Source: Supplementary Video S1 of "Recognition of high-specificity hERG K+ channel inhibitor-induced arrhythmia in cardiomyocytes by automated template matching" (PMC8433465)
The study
The authors culture human induced pluripotent stem cell-derived cardiomyocytes (iCell) on glass carrying gold interdigitated electrodes, record mechanical activity of the cells as impedance changes, and test software that compares signal shapes before and after drugs that block the hERG potassium channel.

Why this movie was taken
To look directly at the cells on the electrode device, as a check of the culture behind the impedance recordings. Single greyscale panel, 320 by 240 pixels; no dye is mentioned and the recording method is described as dye-free. The electrode branches are rows of joined circles, 90 µm in diameter, with 120 µm between the centres of adjacent branches; the rows of black discs match this pattern, and cells can be seen only in the grey gaps. No drug is mentioned for this movie. Culture age, frame rate and real duration are not stated; no clock or scale bar is visible in the frames supplied. The file has 1777 frames but only about 445 distinct ones, so many are repeats.

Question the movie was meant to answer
What is the state of the cells seeded on the electrodes, and what, if anything, changes over time, where and in what pattern?

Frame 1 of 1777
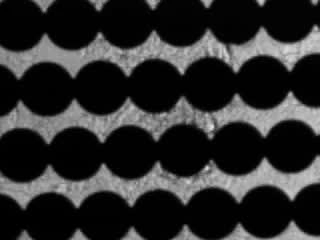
Human iPSC-derived cardiomyocytes have been seeded on glass carrying gold electrodes, and they should normally work as a self-paced, electrically coupled sheet. In such cultures, spontaneous depolarisation opens L-type calcium channels, calcium released from the sarcoplasmic reticulum drives actomyosin shortening, and gap junctions pass the impulse from cell to cell. Repolarisation, partly through hERG current, then ends each action potential and lets the cells relax. Each contraction changes cell shape and contact with the substrate, and so the impedance, which is why a drug that blocks hERG can alter the signal's shape. This movie, with no drug mentioned, asks whether the cells behind those recordings are alive and moving, and whether they move together.

In this frame the cells are attached but unevenly spread. Granular, ridged material fills many gaps between the opaque electrode discs, its contrast coming from unstained cell thickness and refraction, and individual cell borders cannot be traced. Steep folds and bright rounded spots beside some discs are probably thicker cell clusters or edges, though dead cells are possible. Smoother stretches may be bare glass or very thin, flat cells. A single frame cannot show whether the cells are contracting, or whether they connect across the hidden gold.

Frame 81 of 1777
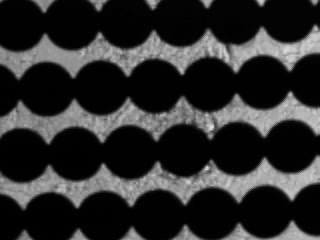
The cardiomyocytes contract and relax once in this interval, the first sign that the culture is alive and mechanically active. They hold still at first, then shorten near frame 40: the bright spot at the lower edge of one central electrode disc vanishes, the texture beside it darkens and the cluster at the upper edge is pulled aside by 5 to 6 µm. Recovery is more gradual, with the spot returning through a dim stage, and the current frame closely matches the start. The electrode outlines stay put, which argues against stage drift or a focus change.

Calcium-triggered actomyosin shortening would drag and thicken the cells, changing how they refract light; calcium reuptake and elastic recoil would then restore them. The bright spots may still be dead cells or debris, but at least the lower one probably rides on living, contracting cells. The motion is largest around this disc but not confined to it: the textured material in the other gaps shifts in the same beat, by about 1 to 5 µm, while one featureless stretch stays still and is probably bare glass. Near-simultaneous motion across gaps separated by opaque gold suggests one coupled sheet. One cycle cannot establish rhythm.

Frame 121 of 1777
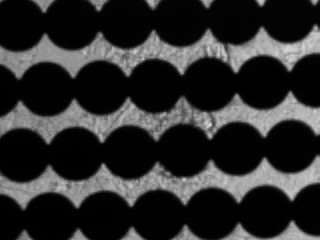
The cardiomyocytes begin a second contraction after a long quiet phase, so the first was not an isolated twitch and spontaneous, repeated beating becomes the likely reading. The cluster around the central disc holds its relaxed shape for most of the interval, then changes abruptly just before the current frame, about 78 frames after the first onset: the lower bright spot disappears again, the texture along that edge darkens and the upper cluster deforms. During the pause, pacemaker currents and calcium cycling probably carry the membrane slowly to threshold, unseen here; the sudden change fits rapid calcium-triggered shortening.

The same spot vanishing twice suggests that the same cells are recruited each time. The tissue below the disc moves toward it as the spot goes, so the spot is probably pulled behind the opaque gold rather than only refracting light differently, which would place part of the contracting mass over the electrode. Folds in the next gap up are pulled sideways in the same beat, and so is the fainter texture of the more distant gaps, which favours one coupled sheet; only the featureless stretch stays still. Relaxation has not yet been seen, and two beats cannot establish regularity.

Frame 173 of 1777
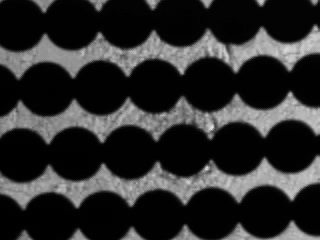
The contracting cardiomyocytes relax, completing the second beat, and then rest for the remainder of the interval. The patch around the central disc stays shortened briefly; the lower bright spot then reappears, about 18 frames after onset, and the upper cluster recovers its outline. The last of the recovery is slower, so relaxation is again more gradual than shortening, as in the first beat.

Repolarisation, partly through hERG, probably closes calcium channels while SERCA and the sodium-calcium exchanger clear calcium, releasing actomyosin. Return to the same position suggests elastic recoil of anchored cells rather than migration or detachment.

The folds in the next gap up and the fainter texture in the distant gaps slide back over the same short period, which strengthens the case for a sheet linked across the gold, though passive tugging between regions could do this too. The featureless stretch stays still. The later stillness is the resting phase between beats.

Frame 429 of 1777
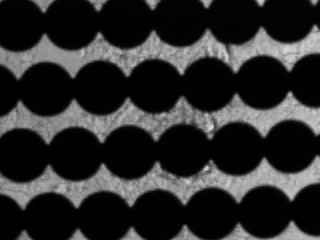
The cardiomyocytes beat three times in this interval, with onsets near frames 196, 274 and 355, and each time return to the same resting shape, so they beat repeatedly from stable anchorage. At each shortening the lower bright spot disappears, the texture along that edge rearranges and the bright material in the upper cluster shifts slightly away from the disc. Recovery passes through an intermediate stage, with the spot dim and only partly back before it regains its full brightness. This supports the gradual relaxation seen in the earlier beats, and partial re-emergence at the rim fits cells being drawn behind the gold, although refraction could contribute.

Fast shortening fits near-synchronous calcium release, and the slower return fits calcium reuptake and elastic recoil. The longer rest after each beat is probably diastole, with pacemaker currents moving the membrane toward threshold. Tissue in the distant gaps moves with every beat too, but by less, so beating is strongest in this patch without being limited to it. Onsets are 78 to 81 frames apart, as between the first two beats, which points to steady pacing.

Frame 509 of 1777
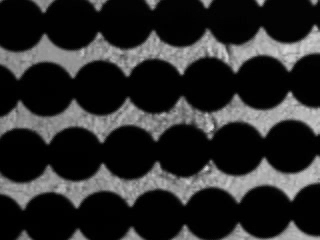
The cardiomyocytes fire another beat soon after the interval opens, then rest for most of it, so the same cells are still being recruited without visible decline. During shortening, the lower bright spot vanishes from one side of the rim while bright granules appear along the other side, and the upper cluster shifts away from the disc. This paired loss and gain suggests that actomyosin drags material sideways over the opaque gold, although tilting cells could also redirect the light.

The folds in the next gap up are pulled sideways in that same contracted state, supporting a sheet coupled by gap junctions, though passive pulling remains possible. The spot is back, slightly dimmer, by the next relaxed view, and then stays constant. Calcium removal and elastic recoil probably restore the shape, with no net displacement after the beat. The distant gaps move more weakly with the same beat, apart from the featureless stretch. The onset near frame 433 is 78 frames after the previous one, so pacing still looks regular.

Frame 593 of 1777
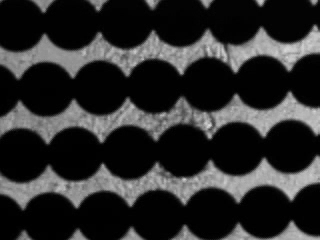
The cardiomyocytes complete one beat, rest, then start another, so this interval holds a whole cycle and the next activation. The patch is shortened soon after the start, with the lower bright spot gone. The spot is back but dimmer in the next view, then steady through a long rest before it vanishes again in the current frame. Counting the preceding beat, the last contractions are 78 frames apart, the same spacing as earlier. That strengthens the case for a regular pacemaker, probably a membrane and calcium clock resetting after each repolarisation, though repeated frames prevent a real rate.

In the current contraction the upper cluster shifts away from the disc and the folds in the next gap up are pulled sideways again, consistent with coupled activation or passive pulling across the gold. Granules farther out on the granule side of the disc move as well, by several micrometres, so tension or the impulse reaches well beyond the central patch. The featureless stretch stays still, probably cell-free.

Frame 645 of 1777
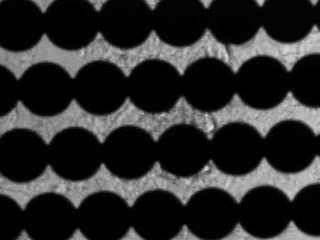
The cardiomyocyte patch holds its contraction briefly, relaxes and returns to diastole, completing the beat that began at the end of the last interval. The lower bright spot stays hidden in the next view too, then reappears while granules along the opposite side of the rim still linger. The shape is settled by the following view and then stays constant. The upper cluster moves back toward the disc over the same period. This staggered recovery fits force outlasting the first moments of shortening, then falling as calcium is cleared and anchored cells recoil; the lingering granules may mark tissue that relaxes slightly later or is pulled back passively.

The folds in the next gap up soften alongside, so the upper tissue still follows the patch, by coupling or traction. No new beat starts in the roughly 50 frames since this one began, consistent with the 70 to 80 frame spacing but not a test of it. The smoothest area remains featureless and still.

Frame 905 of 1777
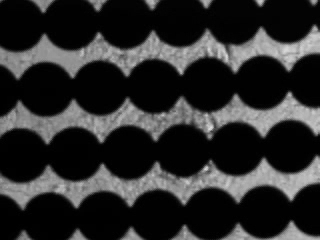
The cardiomyocytes beat three times, with onsets near frames 670, 748 and 826, and rest in an unchanged shape between beats; the last shortening is caught partway. The lower bright spot dims first, before the granules farther along that rim brighten. Full contraction then hides the spot, brightens the granules and shifts the upper cluster away from the disc. During recovery the spot returns while the granules still linger, before everything settles.

The granules therefore lag in both directions, which a block of tissue sliding rigidly back and forth would not show. Activation may spread through gap junctions, with those cells firing and relaxing slightly later, or compliant tissue may be pulled with a delay. Frame repeats make the delay hard to measure.

The beats follow the one near frame 589 at intervals of 78 to 81 frames. The cells are still in diastole about 79 frames after the last onset, as expected with the next beat nearly due. That supports a fairly steady pacemaker without proving it.

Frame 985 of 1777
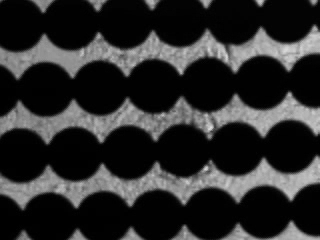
The cardiomyocytes fire again almost as soon as the interval opens, then spend the rest of it in diastole. The lower bright spot dims and is then hidden, granules brighten along the opposite side of the rim and the upper cluster moves away from the disc. In the next view the spot is back but dimmer and the upper cluster has nearly returned, while a trace of the granules lingers, so those cells again relax late, through delayed activation or passive recoil. The resting shape then returns and holds, which argues against fatigue, detachment or slow contracture.

The folds in the next gap up are pulled sideways with the beat and slide back afterwards, still consistent with coupling or traction across the gold.

This activation, near frame 907, comes about 81 frames after the previous onset, close to the 78 to 81 of earlier beats. Any difference is no more than about one distinct image, so beat-to-beat variation is not demonstrated and pacing looks steady.

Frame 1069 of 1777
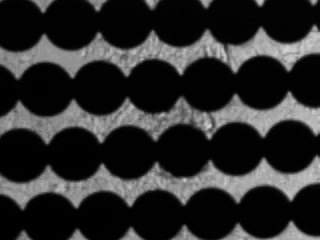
The cardiomyocytes complete one beat, rest and are caught entering the next. In the first beat the lower bright spot disappears, granules brighten along the opposite side of the rim and the upper cluster moves away from the disc. The spot then returns while some granules linger, before a long, unchanged diastole.

In the current frame the spot is already gone, but the granules have not brightened; that edge is only darker, and the upper cluster is only partly altered. This repeats the order seen on the way to frame 905, so the lag looks like a reproducible feature of the patch. Calcium-triggered shortening may start or develop fastest near the spot, with the granule side activated slightly later through gap junctions or dragged by compliant tissue. Simple geometry may add to it, since the spot lies near the rim and a small shift hides it, whereas the granules must travel farther to emerge.

The two onsets lie about 81 frames apart, the same as the previous interval, so pacing remains steady. Repeated beating continues without visible decline.

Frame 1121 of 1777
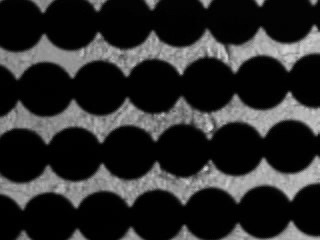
The cardiomyocyte patch completes the beat it had just begun, then settles into diastole. The granule side now brightens while the lower spot is still hidden. The spot next returns, dim, with the granules still visible, and by the following view it is bright and they have largely faded. This confirms that the current-frame delay I inferred was an early stage of the same beat. The order of recovery repeats the order of shortening, so the tissue follows a loop rather than retracing its path, as expected if activation or tension reaches the granule side later. Delayed passive stretch and recoil would look similar.

The spot is hidden for roughly 10 to 25 frames, then the resting shape holds for the remaining 25 or so. Calcium removal after repolarisation probably ends the force. That relaxation phase is one part of the impedance waveform a hERG blocker could alter, though none is mentioned here. The upper cluster recovers alongside, and the smoothest gap stays still.

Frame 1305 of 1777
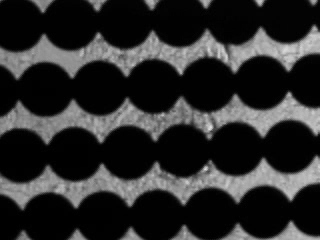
The cardiomyocytes go through two beats, with onsets near frames 1150 and 1228, each with fast shortening, slower relaxation and a long rest. In the second the cells are still fully relaxed ten frames before the contracted view, in which the lower spot is hidden, granules are bright along the opposite side of the rim and the upper cluster sits away from the disc. Ten frames later the spot is only partly back and the granules still linger, and the resting shape needs about ten more. This asymmetry fits near-synchronous calcium release followed by slower calcium removal and recoil, and the late granules repeat the earlier recovery order. Shortening is too quick here to show which side starts first.

The sheet then rests for about 50 frames, with no new beat by 77 frames after onset. The two onsets follow the one near frame 1069 at intervals of about 81 and 78 frames, which favours a steady pacemaker. The resting shape matches that at frame 1121, so the anchorage remains stable.

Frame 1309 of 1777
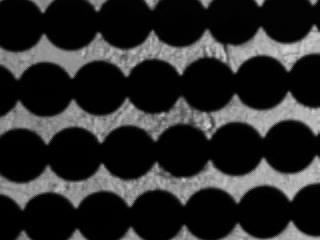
The cardiomyocytes leave diastole and start their next beat within these four frames, about one distinct image, so shortening is too fast to time here. The lower bright spot disappears while the granule side of the rim has not brightened, so the spot side again leads, as on the way to frames 905 and 1069.

The cells around the central disc move with a common direction. The bright material in the upper cluster and a small granule at the bottom of the disc shift the same way by roughly 4 to 8 µm, judged from the 90 µm discs. A similar displacement would carry the lower spot behind the gold, which supports that explanation over refraction alone. The tissue beyond the spot, beside the next disc, is drawn the same way by about 5 µm, and tissue farther along the gaps by 2 to 3 µm, so the strain is widespread and largest here. Several contracting groups probably pull on one attached sheet; the cell-free stretch does not move, which rules out a shift of the whole device.

The folds in the next gap up are pulled sideways in the same step, fitting electrical coupling or traction. Onset comes about 81 frames after the last, consistent with a steady pacemaker.

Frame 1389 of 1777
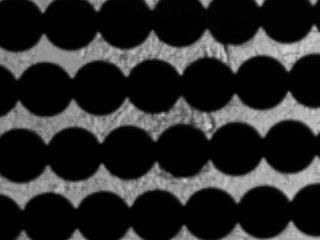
The cardiomyocytes finish one beat, rest and start the next, and this gives the best evidence so far for a steady pacemaker. The granule side brightens while the lower spot is still hidden, then the spot returns as the granules linger, and the resting shape is regained within about 40 frames of onset. It holds until the current frame, where the spot has faded but is still faintly visible, the upper cluster has begun to move away from the disc, and the granules have not yet brightened.

The cells are now in nearly the same early phase of shortening as 80 frames ago, or slightly earlier in it. They also showed this brief phase near frame 1069, three such cycles before 1309. So the cycle is close to 80 frames, and the spot-first order repeats too. A stable pacemaker resetting after each repolarisation, exciting the tissue along the same route, would explain this, though whether the granule side fires late or is pulled late remains open. The real rate cannot be given.

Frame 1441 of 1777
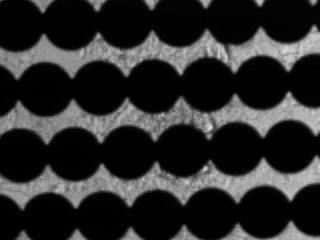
The cardiomyocytes reach peak shortening, relax and settle into diastole, completing the beat that had just begun. The bottom granule tracks the pull: it moves about 9 µm at the peak, returns about halfway in the next view, and is nearly home within about 25 frames of the interval's start. The lower bright spot is fully hidden only around the peak.

The bottom granule does not retrace its path. On the way out it is drawn along the rim and toward the disc together; on the way back the pull toward the disc is released first and the sideways pull outlasts it. The granule side of the rim is dark in the first case and bright in the second. That strengthens the looped motion described earlier: some of the tissue pulling sideways lets go later, through later activation or relaxation or slow viscoelastic drag, which the images cannot separate. Falling calcium and elastic recoil probably drive the return. The resting shape then holds without a new beat, as expected about 50 frames into a cycle near 80.

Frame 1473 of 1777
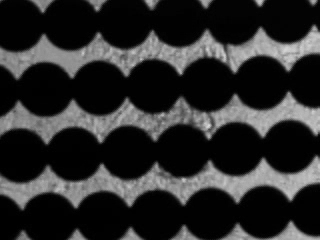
The cardiomyocyte patch stays mechanically silent through the rest of diastole, then shortens within about five frames. The lower bright spot and bottom granule hold their places until the step, with no visible creep beforehand. That fits pacemaker current slowly depolarising the membrane without enough calcium to engage actomyosin, followed by a threshold-triggered release, though neither voltage nor calcium is seen.

As the cells shorten, the upper cluster and bottom granule again move the same way, by about 5 µm. The spot disappears while the granule side of the rim is only darker, so the spot side leads once more. The folds in the next gap up sharpen in the same step, consistent with coupling or traction.

This onset falls about 159 to 168 frames after the one just before frame 1309, with one beat between them. The average cycle is therefore about 80 to 84 frames, a tighter estimate that further supports a steady pacemaker, although repeated frames still prevent a real rate.

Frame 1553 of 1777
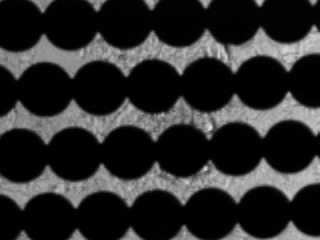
The cardiomyocyte patch completes the beat it had just begun, then stays in diastole for about half the cycle. The granule side brightens while the lower spot is still hidden. The spot is back within about 30 frames of onset as the granules fade, and the resting shape is regained by about 40, so the spot side again leads in both directions. The upper cluster moves back toward the disc and the folds in the next gap up soften.

The rest that follows shows no second, smaller twitch. In other cardiomyocyte cultures, hERG block can delay repolarisation and provoke such early after-contractions, so this clean relaxation probably reflects complete repolarisation and calcium clearance, although a brief twitch could fall between these views.

The patch is still relaxed at least 80 frames after onset, so this cycle reaches at least the lower limit of my 80 to 84 frame estimate. The next beat should be imminent if the pacemaker is steady.

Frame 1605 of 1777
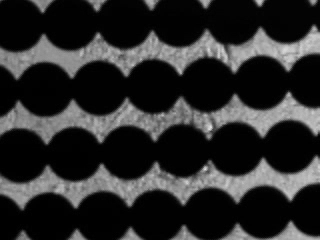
The cardiomyocyte patch fires the expected beat within nine frames, relaxes and returns to diastole, so its spontaneous rhythm continues. The lower bright spot is hidden while the granules opposite it are already bright; the spot side's earlier start, if repeated, falls between views.

About eight frames later the upper cluster is nearly home, but the bottom granule is only about halfway back, the spot is faint and the granules linger. Recovery is therefore uneven, probably because falling calcium releases actomyosin while the tissue recoils at different rates, although later activation of some cells remains possible. The patch nears its resting shape within about 26 frames of onset, sooner than the 40-frame upper limit I gave, then holds it with no visible after-contraction.

This onset is 244 to 257 frames after the one just before frame 1309, three beats earlier, giving an average cycle of 81 to 86 frames. This supports a stable pacemaker, with mechanical rest filling most of each cycle.

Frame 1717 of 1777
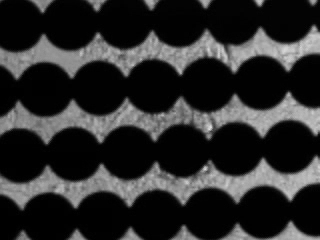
The cardiomyocyte patch completes another beat and returns to an almost identical resting shape, with no visible fatigue or loss of anchorage. The cells go from fully relaxed to strongly shortened within ten frames: the lower bright spot is hidden, granules brighten opposite it and the upper cluster moves away from the disc. Ten frames later the upper cluster is nearly home while the spot is still dim and smeared; rest is regained by about 20 to 30 frames after onset. Falling calcium and elastic recoil probably drive this uneven return. The activation order falls between views.

The patch then stays still for about 50 frames without a visible after-contraction, which suggests complete repolarisation and calcium clearance, although neither is seen.

This onset comes 328 to 342 frames after the one just before frame 1309, four beats earlier, narrowing the average cycle to about 82 to 86 frames. The current diastole, 70 to 80 frames after onset, fits that steady pacemaker, with the next beat nearly due.

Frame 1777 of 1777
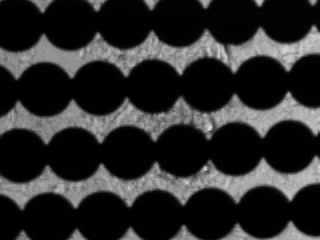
The cardiomyocytes fire the expected beat within ten frames, relax and end the movie in diastole, indistinguishable from their previous resting shape. At strong shortening the lower bright spot is hidden, the opposite granules are bright and the upper cluster sits away from the disc. Ten frames later the cluster is nearly home, while the spot is dim and the granules linger. Rest is regained by 20 to 30 frames after onset, without a visible after-contraction, as expected if repolarisation and calcium removal finish cleanly.

This onset comes about 411 frames after the one just before frame 1309, five beats earlier, so the average cycle is about 82 frames. A steady pacemaker is now well supported, though repeated frames still hide the true rate.

Overall, the culture contains living, firmly anchored cells that beat spontaneously without visible decline. The motion is largest around the central disc and in the folds above, but tissue in every textured gap moves in each beat within about one distinct image of the rest, so the culture behaves as one synchronised sheet. That makes electrical coupling across the gold likely, though unproven. The featureless stretch never moves and is probably free of cells.

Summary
The iPSC-derived cardiomyocytes beat spontaneously as one nearly synchronous sheet, contracting and recoiling from stable anchorage on the electrode glass. Pacemaker depolarisation, calcium release and actomyosin shortening probably drive each beat, with repolarisation and calcium removal ending it; none of these steps is imaged. There are 22 beats, the first near frame 40 and the last near 1720, with none missed. Cycles average 80 frames over the movie. Real rate is unknown because frame timing is unknown and each distinct image fills about four frames.

Shortening takes less than ten frames, recovery 20 to 30 or occasionally longer, and mechanical rest fills most of the cycle. Peak displacement is about 9 µm beside the central disc, 5 to 6 µm in the cluster above it, and about 1 to 5 µm in most other places; it is the same in the first and last beats. The resting pattern is nearly the same at frames 1, 509, 1441 and 1777. The electrodes drift slowly by about 3 µm over the whole movie but do not move with the beats, so this drift does not explain them.

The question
The movie largely answers the question. It clearly shows living, attached cardiomyocytes beating repeatedly, with no visible decline in motion. Contraction is visible at frames 1069 and 1309, and rest at 509, 1441 and 1777. Motion is strongest around one central disc and in the folds in the next gap up, but textured tissue in all three main gaps moves in the same beats, starting within about one distinct image of each other. The weakest motion is at the spot-side end of the lower gap and in part of the gap containing the upper cluster. One featureless stretch never moves and is probably cell-free. Such synchrony makes electrical coupling likely, but true rate, cells hidden by gold and the share of active contraction versus passive stretch remain unresolved, and no drug response is tested.

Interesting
1. The beat interval lengthens slightly, from about 79 frames early to 82 late. This could reflect cooling, medium change or pacemaker drift. I am fairly confident in the trend within the file, where images are repeated evenly throughout, but not in its cause, since dropped frames in the original recording could mimic it. Original timestamps with temperature-controlled, longer recording would test it.

2. The spot side often shortens and recovers before the granule side (frames 1069, 1309, 1389), and tissue below the disc follows a loop: the pull toward the disc is released before the sideways pull. The gaps farthest out on the granule side also reach half-shortening slightly later than the upper cluster in all 22 beats, but by less than one distinct image. So does the spot-side end of the lower gap, so this is not a simple one-way wave. Activation may spread between cells, or some regions may contract more slowly. I am fairly sure of the order, unsure of the cause. High-speed calcium or voltage imaging, with gap-junction block, would separate these.

3. Tissue on the granule side of the upper cluster, in the same gap, is pulled by less than 1 µm toward that cluster in every beat, then past its resting place the other way before settling. A tug of war between contracting groups that let go at different times would do this; one elastic patch pulling and recoiling would not easily. In other hiPSC cardiomyocyte sheets, spontaneous contraction starts at several sites and relaxation spreads outward from the centre (PMC7511828). I am confident of the reversal, less so of the explanation. Calcium imaging with local traction measurements would test it.

